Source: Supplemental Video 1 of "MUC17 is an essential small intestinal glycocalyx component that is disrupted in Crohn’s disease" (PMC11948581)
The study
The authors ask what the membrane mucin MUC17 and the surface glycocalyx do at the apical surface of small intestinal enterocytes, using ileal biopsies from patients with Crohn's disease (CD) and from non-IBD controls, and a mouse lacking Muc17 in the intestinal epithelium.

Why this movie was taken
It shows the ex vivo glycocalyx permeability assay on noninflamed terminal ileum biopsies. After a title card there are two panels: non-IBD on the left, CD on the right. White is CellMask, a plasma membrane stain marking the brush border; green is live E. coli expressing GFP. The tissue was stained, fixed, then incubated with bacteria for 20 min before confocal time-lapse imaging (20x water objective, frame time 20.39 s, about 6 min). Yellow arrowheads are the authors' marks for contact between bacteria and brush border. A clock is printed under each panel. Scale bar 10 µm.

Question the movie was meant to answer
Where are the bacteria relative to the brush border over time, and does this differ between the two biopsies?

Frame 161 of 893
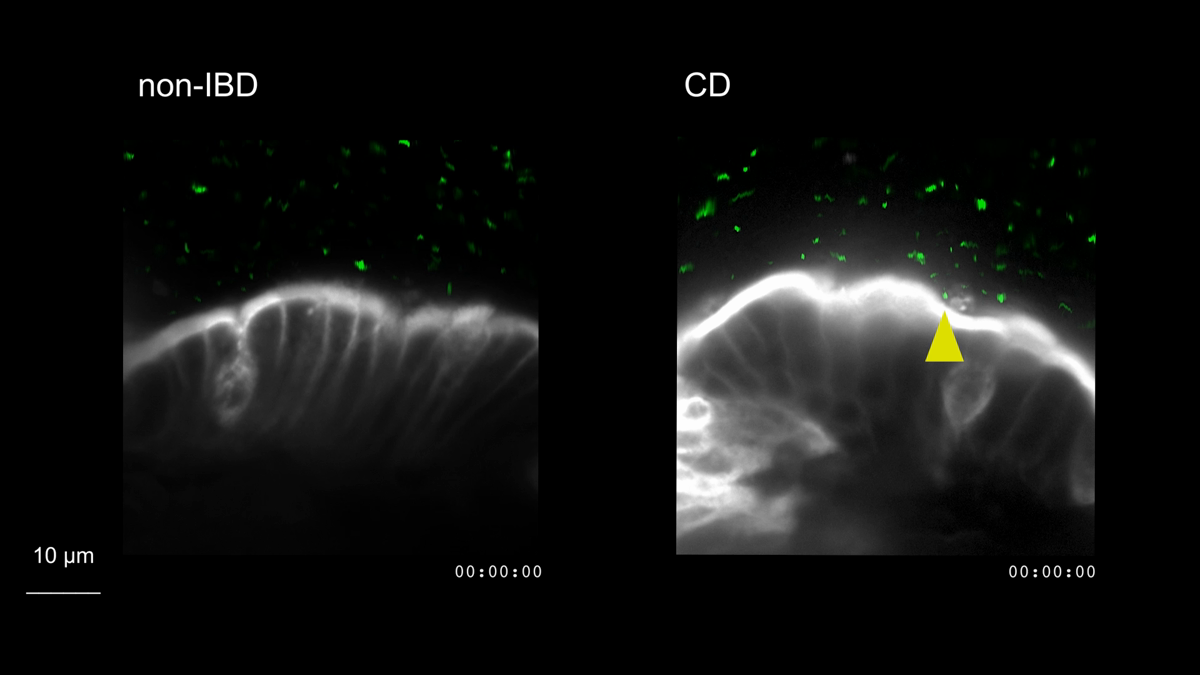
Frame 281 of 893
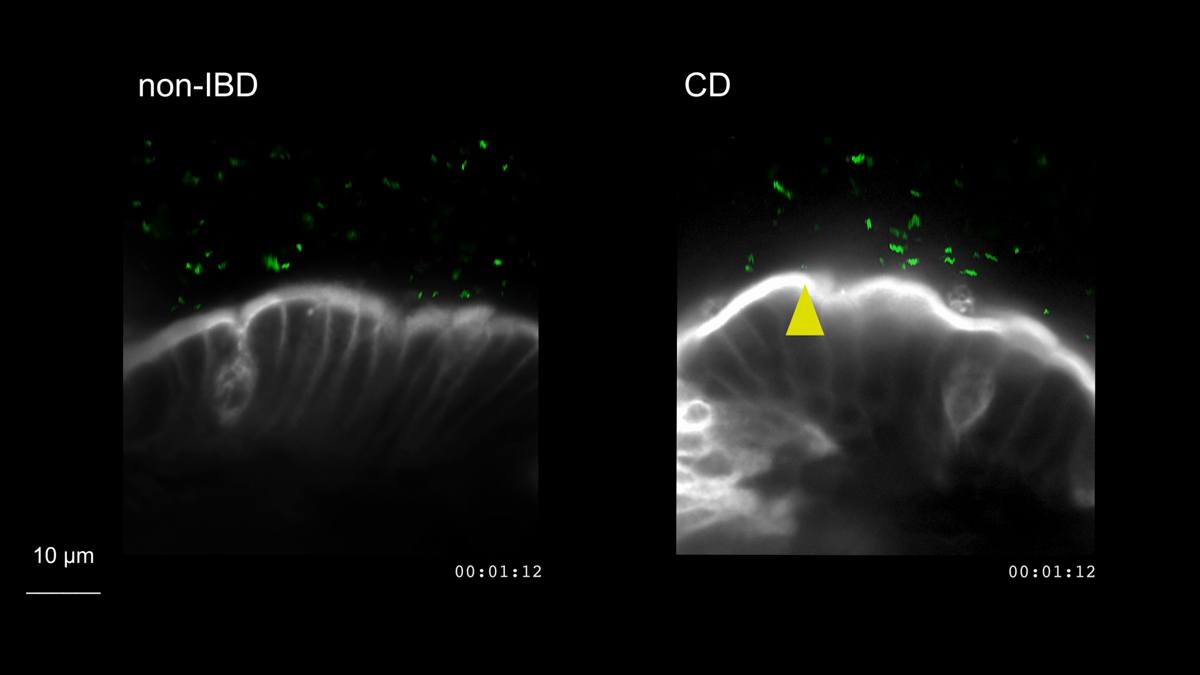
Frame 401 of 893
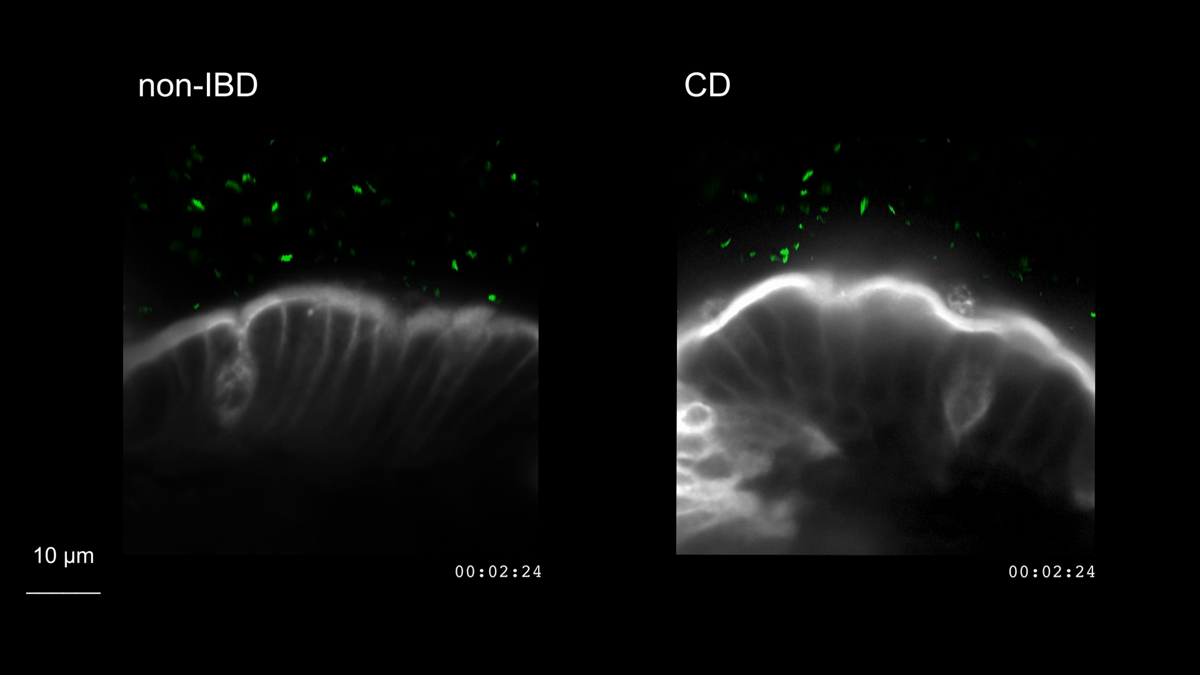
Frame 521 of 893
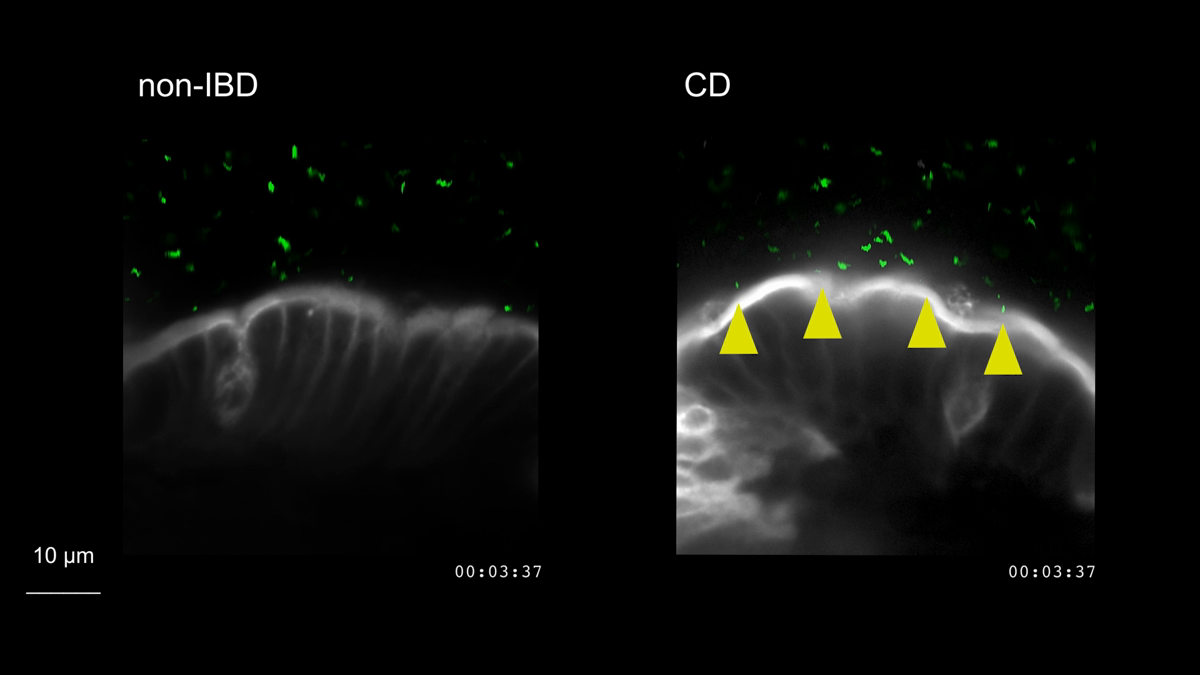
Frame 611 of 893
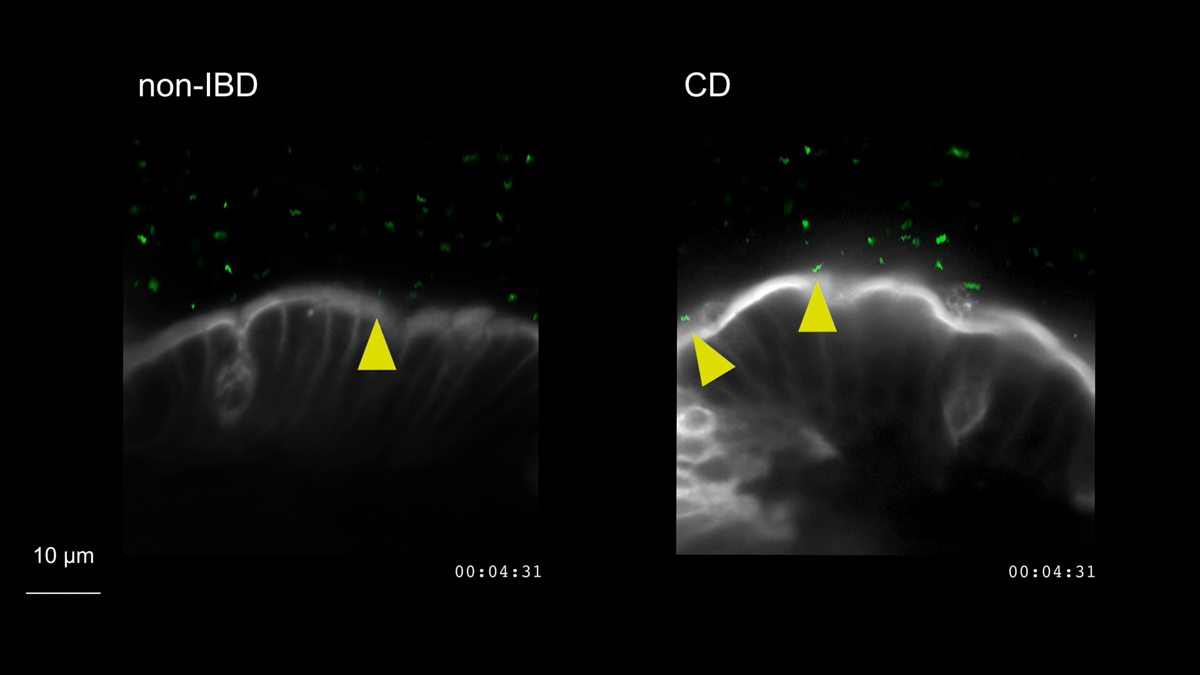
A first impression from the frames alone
One E. coli stays at the outer edge of the non-IBD surface layer for the whole recording. Seen: the notes follow one bacterium over the same enterocytes in all 20 scans, mostly 1-1.5 µm from the brush border. Its neighbours turn over, and its GFP signal rises several fold. No other site in either panel stays occupied as long. Inference: the cell may be lodged in the outer glycocalyx or held by a mucus strand from the neighbouring goblet cell, so an intact surface could retain bacteria as well as exclude them. The rising signal more likely reflects drift into focus than new GFP. Sampling about every 18 s cannot fully exclude replacement by another cell at the same trap.

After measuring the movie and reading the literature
One bacterium stays trapped beside healthy gut lining
In a six-minute recording of E. coli over one fixed biopsy of healthy human ileum, 1 of about 59 bacterial tracks near the surface stays at one spot roughly 1.5 µm above the cells throughout, while the others come and go.

What holds this bacterium cannot be tested here: there is no mucus or MUC17 stain, no depth and no perturbation. That it stays is well supported.

Enterocytes carry a membrane-mucin glycocalyx about 1 µm deep beneath loose mucus. The paper watches GFP E. coli over fixed biopsies to see how close they come. The first reader noticed one bacterium near a goblet-cell notch in the non-IBD panel that seemed never to leave.

It is there. Of 59 non-IBD tracks that come within 2 µm of the border, one lasts all 20 scans; of 72 in CD, none does. A blind search finds this site occupied 20/20 times and no other above 14. Two shuffling nulls never give a track longer than 6. The same spots added to the CD panel are all detected, so CD glare does not explain their absence. One against zero still says nothing about disease.

The cell jitters by a few tenths of a micrometre and drifts about 0.7 µm. Identity across 18 s gaps is inferred. Brightness climbs smoothly, unlike any of 20,000 random sets of other cells. Against it, 5 of 19 steps exceed 4 px, a strict gate breaks the track, and the first two scans might be another cell.

It sits 1.1-2.1 µm from the CellMask edge, mostly beyond the published glycocalyx. Leftover mucus, debris or a filament is therefore the likeliest holder, by inference. No strand is visible, and a nearby bacteria-poor band is not clearly beyond chance. Focus drift probably explains the brightening, but bleaching prevents a clean test. The tissue was fixed first, so an active host response is excluded.

The authors have already drawn this cell: Figure 1F inset 1 shows a matching knot, without comment in the text read. Their Figure 4C shows mouse mucus holding bacteria above the epithelium. Trapping of single E. coli in gels (PMC6502825) and stopping near cells are known. This is one new instance of a familiar behaviour.

The useful remainder concerns counting. This cell gives 19 of my 81 non-IBD detections within 2 µm. If the paper's spots were summed per scan, which is not stated, long stays would inflate a contact count. Here that would raise the non-IBD value, so it works against the reported difference and does not create it. One cell in one biopsy cannot show that healthy glycocalyx retains bacteria.

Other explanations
1. Different bacteria replacing each other at one trap, about 8%. For: 18 s sampling; 5 of 19 steps above 4 px; a 6.5 px jump between scans 2 and 3; neighbours within 8-12 px in scans 6, 7, 8 and 17. Against: ramp smoother than 20,000 of 20,000 random sets. The first two scans are the likeliest to be another cell.
2. Imaging artefact (hot pixel, frozen frame), under 2%. Against: the spot moves and changes shape among neighbours that turn over.
3. Held by the intact MUC17 glycocalyx, about 12%. For: non-IBD panel, none in CD. Against: 1 v 0 events, gap above 1 µm in 19 of 20 scans, no MUC17 stain.
4. Goblet-cell mucus strand, about 15%. For: the notch is about 45 px (6 µm) away; a bacteria-poor diagonal band ends close by. Against: no strand in stretched CellMask; the band was chosen after seeing the data, and random fields reach minima of 2-8 against the 1 observed. Mucus is not stained, so absence in CellMask is weak evidence.
5. Pocket between the surface and out-of-plane tissue, about 15%. For: a CellMask haze wedge meets the border here. Against: other bacteria in the pocket turn over.
6. New GFP synthesis as the cause of the ramp, under 10% (inference: PBS-washed cells, minutes).

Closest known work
Nearest: PMC11948581 (source, opened). Same field; track drawn in Figure 1F inset 1, not discussed.
PMC6502825 (opened): single E. coli in 3D gels are confined to about 1 µm and then escape, with broadly distributed trap times. Same behaviour; differs in being synthetic hydrogel, not tissue.
PMC3406100 (opened): Salmonella swimming near HeLa cells stop at obstacles, some to the end of the movie; transient stops need no fimbriae. Differs: species, cell line, surface contact.
PMC8805028 (opened): stationary Salmonella on human enteroid monolayers. Differs: pathogen on live cells.
PMC5893601 (opened): loose small-intestinal mucus readily traps luminal content; glycocalyx up to 1 µm. Differs: mouse labelling, no single bacteria.
PMC13643018 (review, opened by keyword): the assay extended to bacteria; no retention in the passages read.
PMC2752161 (abstract only): MUC1 as a releasable decoy for H. pylori.
PMC6547020: could not be opened.
Left as new: only the measured stay of one E. coli at 1.1-2.1 µm over a fixed human ileal brush border, and its weight in a 2 µm count.

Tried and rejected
Strand in CellMask: only a smooth haze wedge.
Bacteria-free band as a mucus sheet: not clearly beyond chance.
General GFP brightening: no population trend.
Long-stay site in CD: none, and detection in CD glare was checked by adding the same spots.
A non-IBD/CD difference in retention: 1/59 v 0/72, not supported.
Checking the paper's contact difference in this movie: detections within 2 µm are 81 v 84, and within 1 µm 16 v 27. The CD border is overexposed and my edge is not the Imaris surface, so this neither confirms nor contradicts the paper.
Focus test: inconclusive. GFP values include display scaling and approach saturation (about 220), so 4-fold is a display value.

